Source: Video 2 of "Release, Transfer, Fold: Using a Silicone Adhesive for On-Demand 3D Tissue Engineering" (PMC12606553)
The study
The authors grow primary human cells on flat, flexible silicone adhesive film, which can be released, moved or folded into 3D shapes, and test how the cells fare.

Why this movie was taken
It is part of the tube-folding test. Human primary small airway epithelial cells were grown on a rectangular film for 17 days under submerged conditions, then rolled into a tube with the cells on the inside. Tubes were 1.5 or 2.5 mm in diameter; which one is shown is not stated. The culture is live. Green is most likely tomato (Lycopersicon esculentum) lectin, used in the paper as a live stain for cilia. Single panel, 366 frames; frame interval and total duration are not stated and no clock is printed. Scale bar 50 µm.

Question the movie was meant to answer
After the sheet is rolled into a tube, is there any ciliary movement, and what is the state of the tissue?

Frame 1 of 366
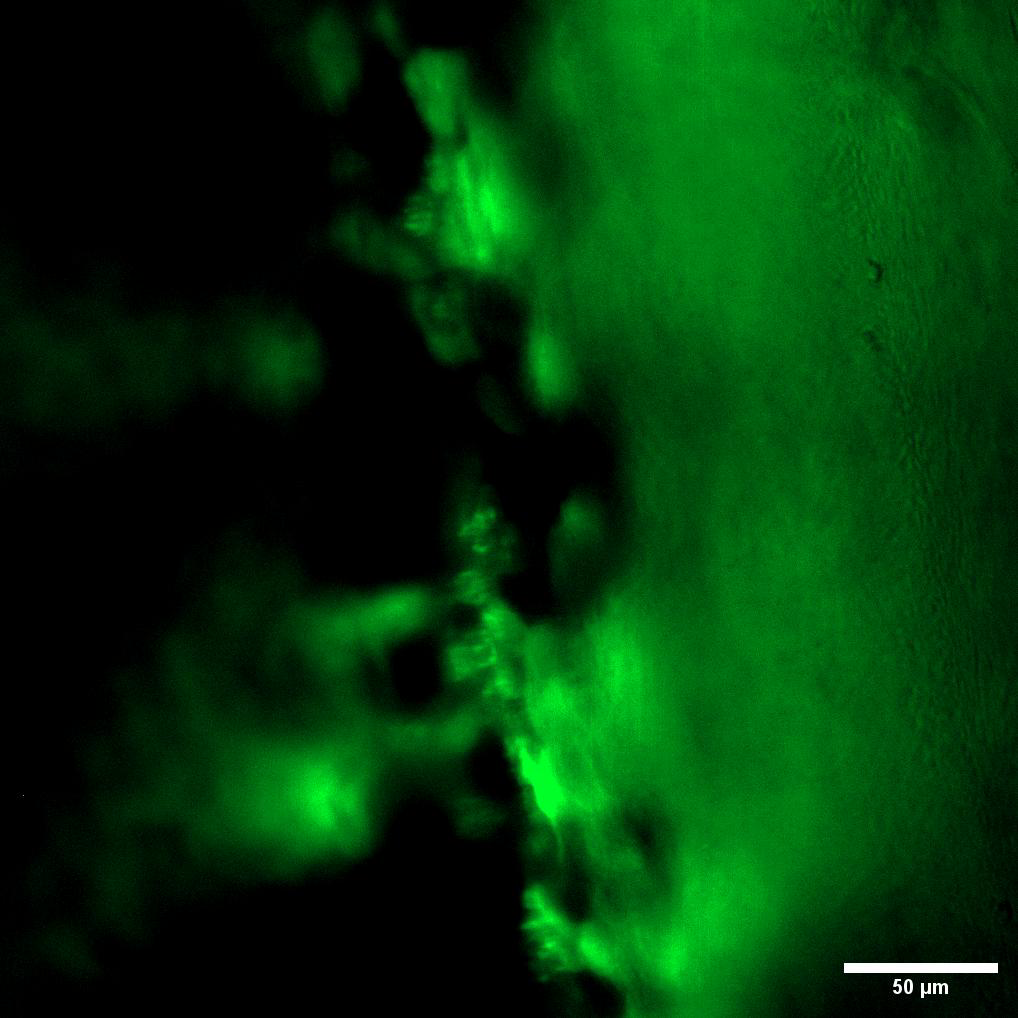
Human small airway epithelial cells line the inside of a rolled silicone film, forming a curved sheet whose apical surface should face the lumen. In the airway, multiciliated cells beat hundreds of motile cilia, driven by axonemal dynein, to carry mucus made by secretory cells. Submerged culture usually favours ciliation less than an air interface does, so the movie asks whether any cells made working cilia and kept them through rolling.

The epithelium is seen partly edge-on, with the dark space probably the lumen and the broad, hazy lectin signal beside it probably the wall and cells out of focus. The lining is uneven: individual cell-sized bodies stand out along its margin, separated by unlabelled gaps tens of micrometres wide, which could be bare film, unstained cells or folds out of focus. Small, finely textured tufts at the margin bind lectin strongly and are candidate ciliated surfaces. Tomato lectin recognises N-acetylglucosamine-rich sugars, so mucus, glycocalyx or debris could look the same. Blurred masses reach into the lumen, one linked to the lining by strands around a rounded hole; they may be shed cells, mucus or lifted epithelium. A single frame cannot show beating; rapid, repeated movement confined to the tufts would.

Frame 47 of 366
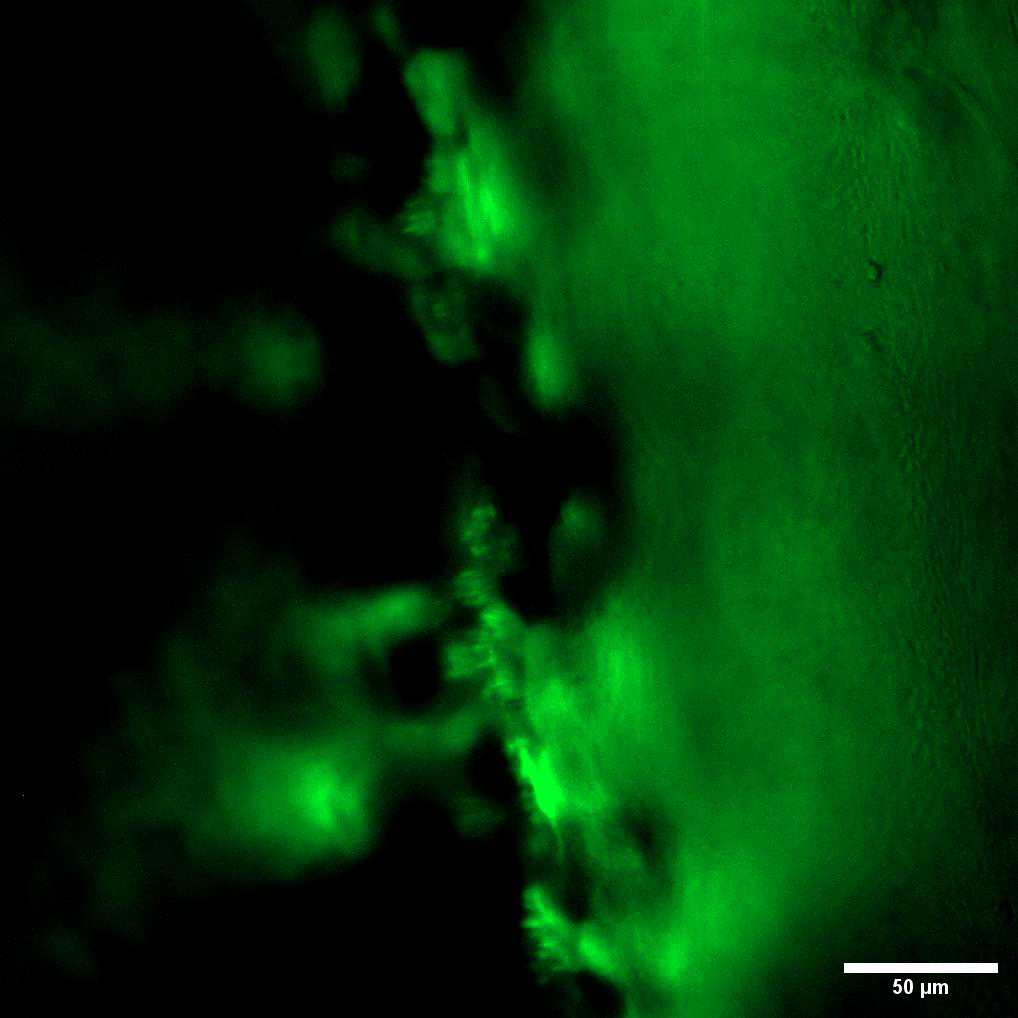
Some cells in the rolled epithelium carry beating cilia: the lectin-bound tufts on the luminal margin swing rhythmically about fixed bases while the cell bodies behind them stay put. The bristles on the upper cell cluster sweep between a slanted and a rounded form through intermediate positions and back, about once every 9 frames. The uppermost tuft beside the rounded hole repeats about every 6.6 frames, and the tuft lower on the same strip about every 8. Because each site keeps its own rhythm, a focus change, tube movement or a common fluid current cannot explain them all; dynein-driven bending of anchored cilia can. Two faint bodies on the luminal side of the upper cluster also pulse, every 12 and 16 frames or so, and are probably ciliated cells out of focus. The true beat frequency is unknown without a clock, and a stroke faster than the sampling could appear slowed.

The masses in the lumen, their connecting strands and the gaps in the lining are essentially unchanged. The beating is therefore not visibly clearing this material, perhaps because it is attached or out of the cilia's reach.

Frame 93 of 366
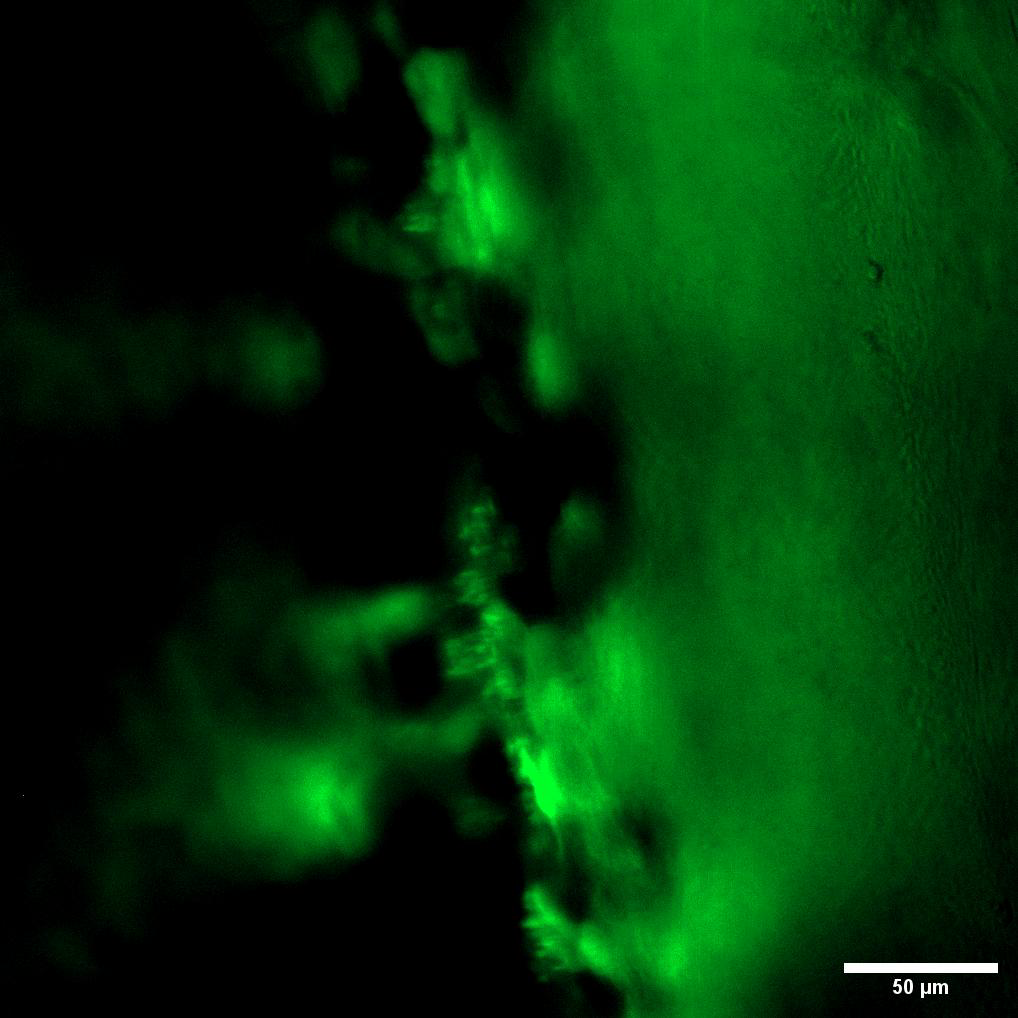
The ciliated cells keep beating, and neighbouring tufts hold different tempos: about 6.7 and 7.6 frames per beat within the uppermost tuft beside the hole, about 11 in the tuft just below it and about 8 further down the strip. Such separate rhythms within a few tens of micrometres point to several cells, or groups of cilia, each driven by its own dynein motors. They also make freely drifting debris, or mucus rocked by one current, a poor explanation for the set. The fine bars in the tufts tilt and bend smoothly from frame to frame, so they are probably bundles of cilia seen side-on.

The luminal edge of the most strongly lectin-bound patch also beats, about every 7 frames, while its core stays still; cilia probably fringe a non-motile body of cell surface or mucus. The cell bodies, gaps and luminal masses hold still. Only patches of the lining are visibly ciliated, and there is no sign of cells detaching or of material being carried along the lumen.

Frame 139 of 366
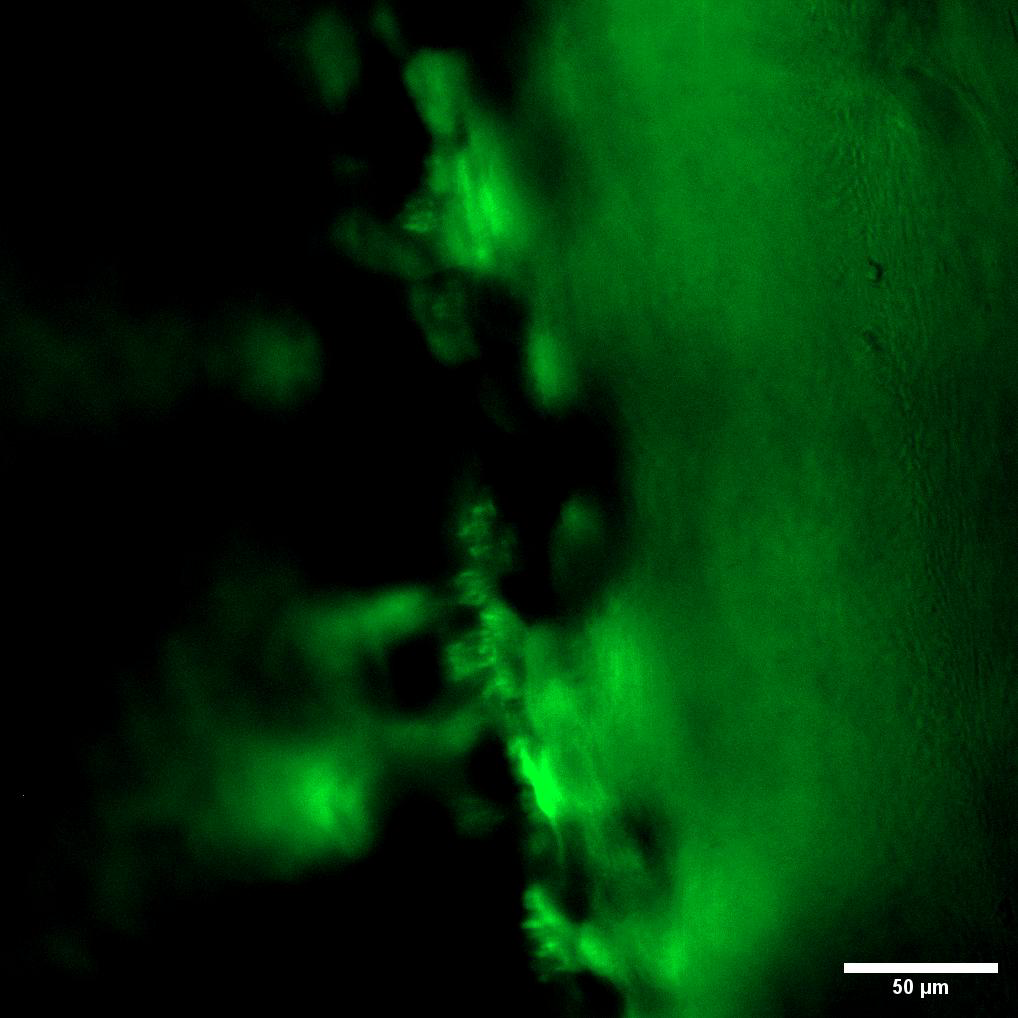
The ciliated cells keep working at the same sites, but several have begun to beat slightly more slowly. Compared with the preceding interval, the tufts on the upper cluster and just above the hole, and the fringe of the most strongly lectin-bound patch, have slowed by roughly 4%, near the limit of what so short a stretch can show. The uppermost tuft beside the hole slows by only about 1%, so a change in recording rate alone would not explain it. Local differences in ATP supply, temperature or second messengers could alter dynein turnover, but nothing here reports which.

The fringe of the strongly lectin-bound patch continues to beat over its still core, so strong binding marks more than moving cilia: the core may be mucus, glycocalyx or cell surface. The strand above the hole holds its shape except where it meets the beating tufts, which weakens the idea that fluid is shaking everything at the margin. The gaps and luminal masses are unchanged, so there is still no sign of transport.

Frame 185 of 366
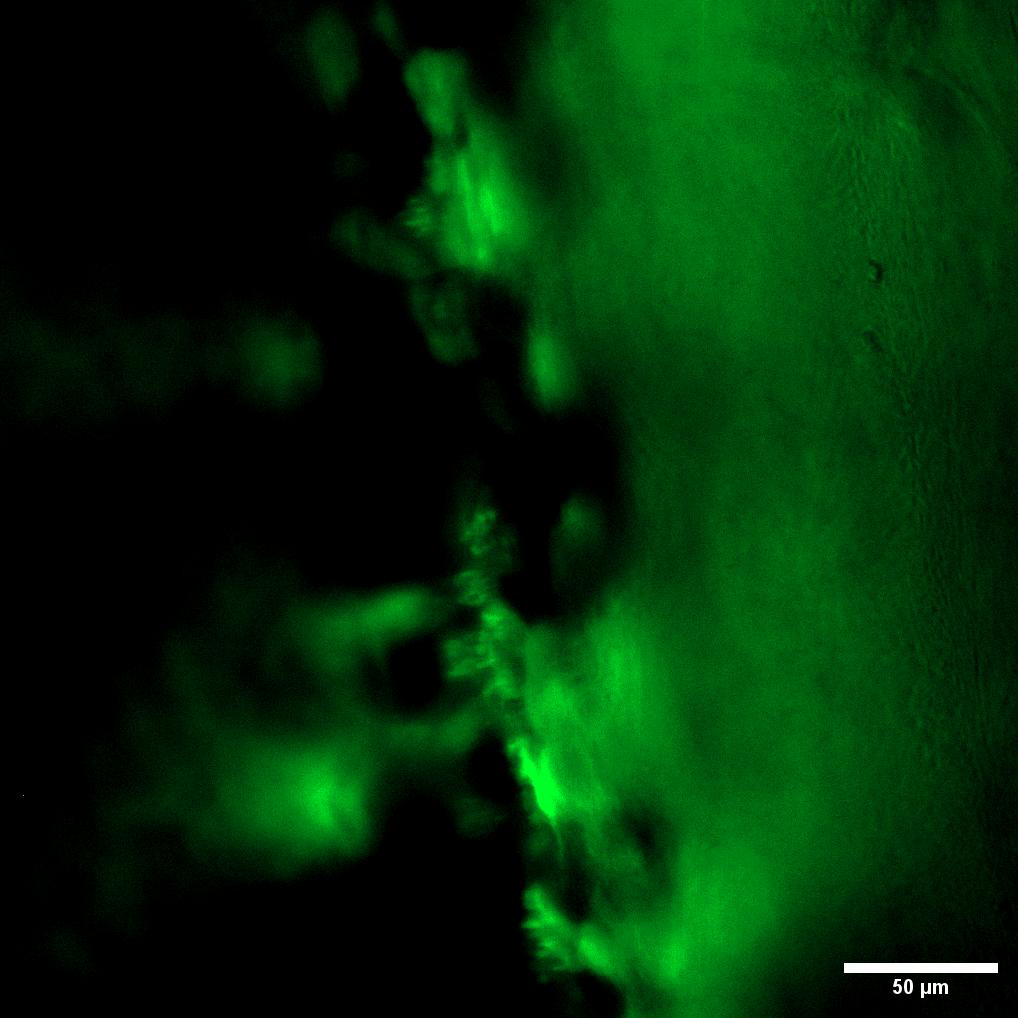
The ciliated cells go on beating without recruiting neighbours, and one group is now clearly slower. The tuft at the lower end of the strip beside the rounded hole takes about 8.6 frames per beat, against about 8 when the movie began, while the uppermost tuft of the same strip still takes about 6.8. Cells on one stretch of lining are therefore changing pace independently. Partial energy depletion or cooling of the culture could slow axonemal dynein, but both would have to act unequally on neighbouring cells.

The most strongly lectin-bound patch keeps a still core under its beating fringe, and the thin tail below it stays in place. The tail is therefore probably a static strand of mucus, membrane or cell edge rather than a moving cilium. The strand above the hole flickers only at the end touching the tufts, in the tempo of the neighbouring cilia, so it is either tugged there or overlapped by out-of-focus cilia.

The luminal masses and gaps in the lining stay put, so the activity still produces no visible clearance.

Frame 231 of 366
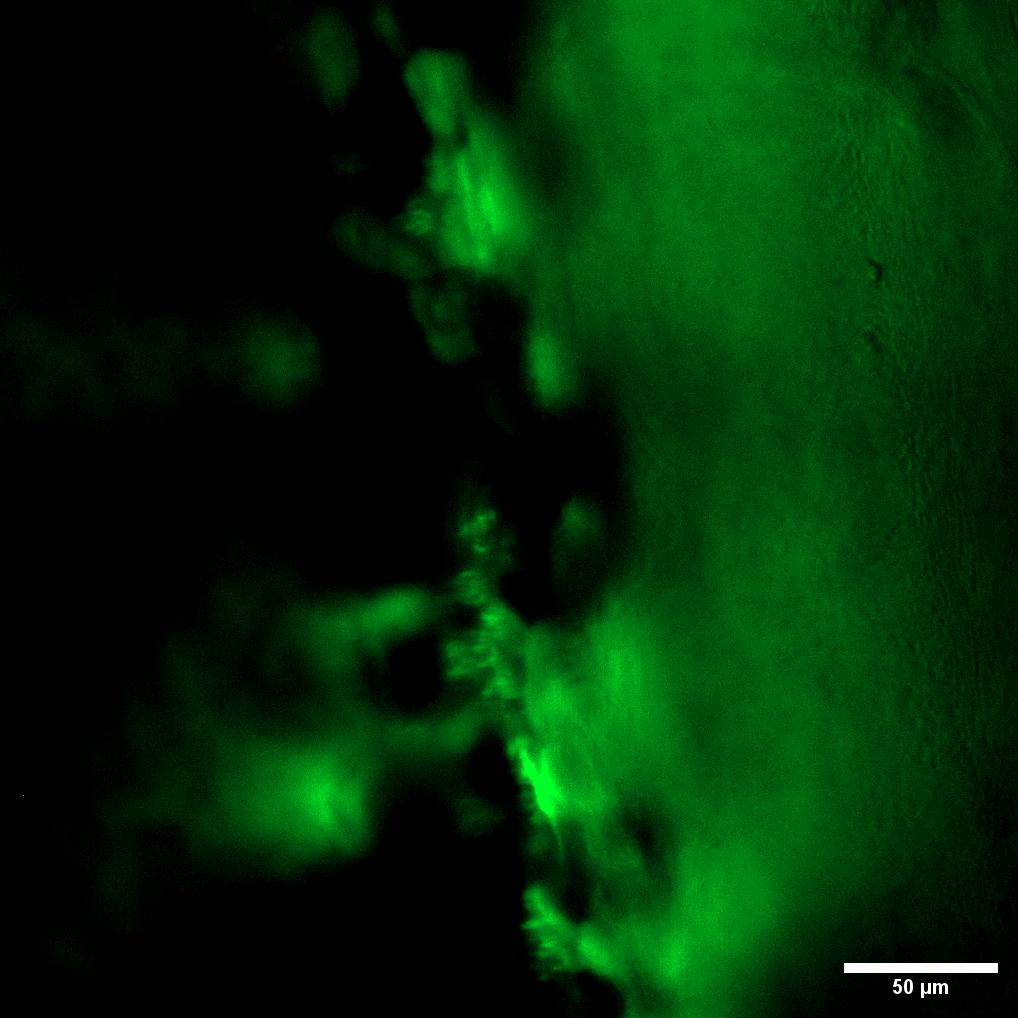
The ciliated cells remain active at the same sites, and the slowing remains uneven. The tuft at the lower end of the strip beside the hole now needs about 8.9 frames per beat, roughly a tenth longer than at the start, while the uppermost tuft stays within about 2% of its starting pace. The tuft on the upper cluster still swings between slanted bristles and a rounded clump, about every 10 frames. Relative tempo can be followed in this way even without a clock, but stroke strength cannot be judged, because the lectin signal has dimmed by about a quarter, probably by photobleaching, and this lowers the contrast of every stroke.

The thin tail below the strongly lectin-bound patch stays straight and in place beside the beating fringe, so it is not visibly tugged. The stationary luminal masses show that this material is not being cleared, but not that the cilia move no fluid: flow without labelled particles would be invisible. The gaps in the lining neither close nor widen, so there is no sign of repair or further cell loss over this interval.

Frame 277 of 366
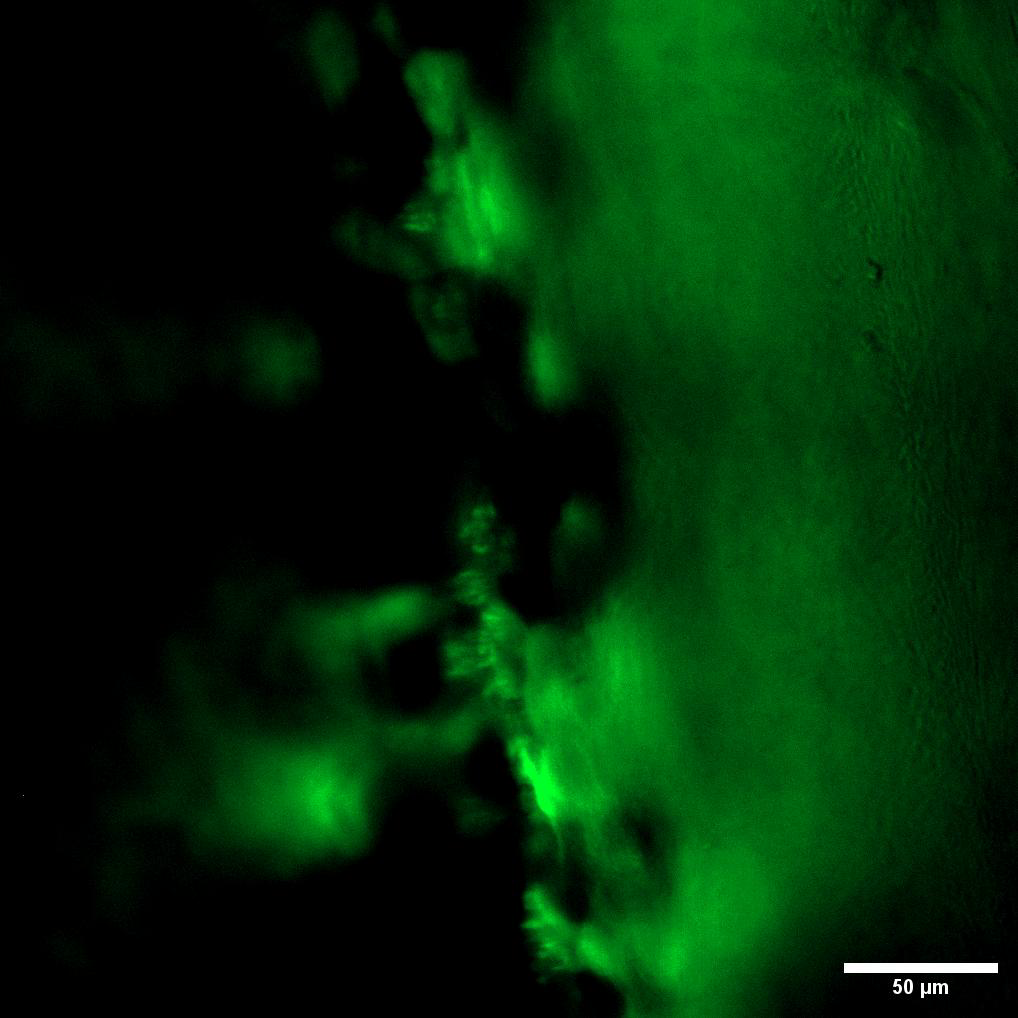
The ciliated cells are still beating at the same sites, and size and tempo together suggest how many are involved. The tuft on the upper cluster is about 10 µm across at its densest, about what one multiciliated airway cell would present, but its moving area spans some 16 µm and contains two rhythms, about 10 and 12.5 frames per beat. It is probably two neighbouring cells, or one cell with two poorly coupled groups of cilia. The active strip beside the hole runs for about 65 µm and holds at least four rhythms, so it probably includes several cells.

The uppermost tuft of that strip has no clearly stained cell body directly behind it, yet it has the steadiest fast rhythm of the strip, about 6.8 frames per beat, matched by neither tuft below. It is therefore probably driven by its own cilia, on an unstained or out-of-focus cell or a still-living fragment, rather than being mucus moved by neighbours.

The luminal masses and gaps stay put, so there is again no visible clearance, shedding or repair.

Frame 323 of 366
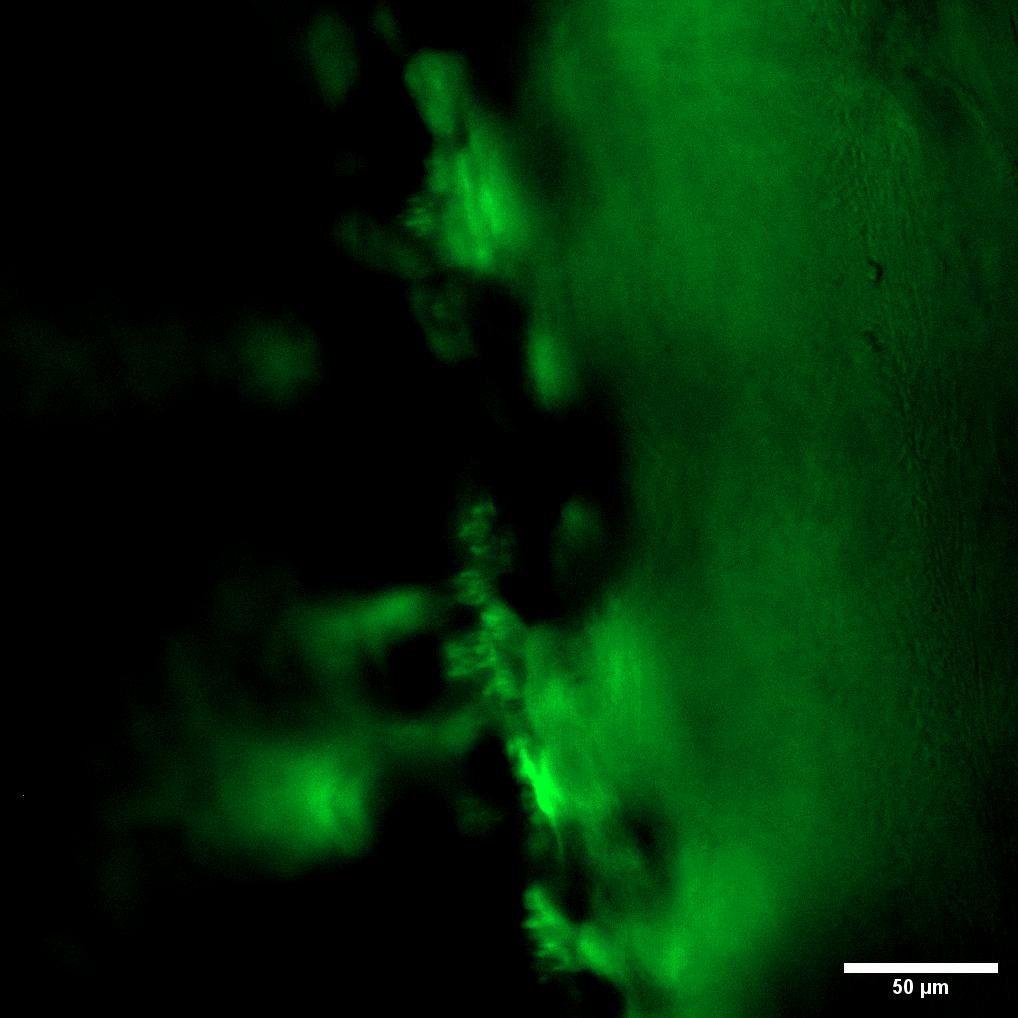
The ciliated cells are still active, and they are not beating as one. Within most tufts the cilia swing together at one tempo, but from tuft to tuft the tempo differs, from about 5 to 17 frames per beat, so their relative phase keeps slipping and no lasting wave can pass along the lining. In stained human trachea, neighbouring ciliated cells mostly beat in a well-coordinated way with similar direction (PMC7468155). Here the quiet gaps probably weaken fluid coupling between cells, and immature polarity or unequal energy supply could add to it. Different apparent tempos mean different true tempos even if strokes were undersampled, so this independence does not depend on the unknown frame rate.

The strongly lectin-bound patch keeps its still core and beating fringe. Cooling the culture or blocking dynein would give a direct test of what drives the movement.

The luminal masses and gaps stay put, with no visible clearance, shedding or repair.

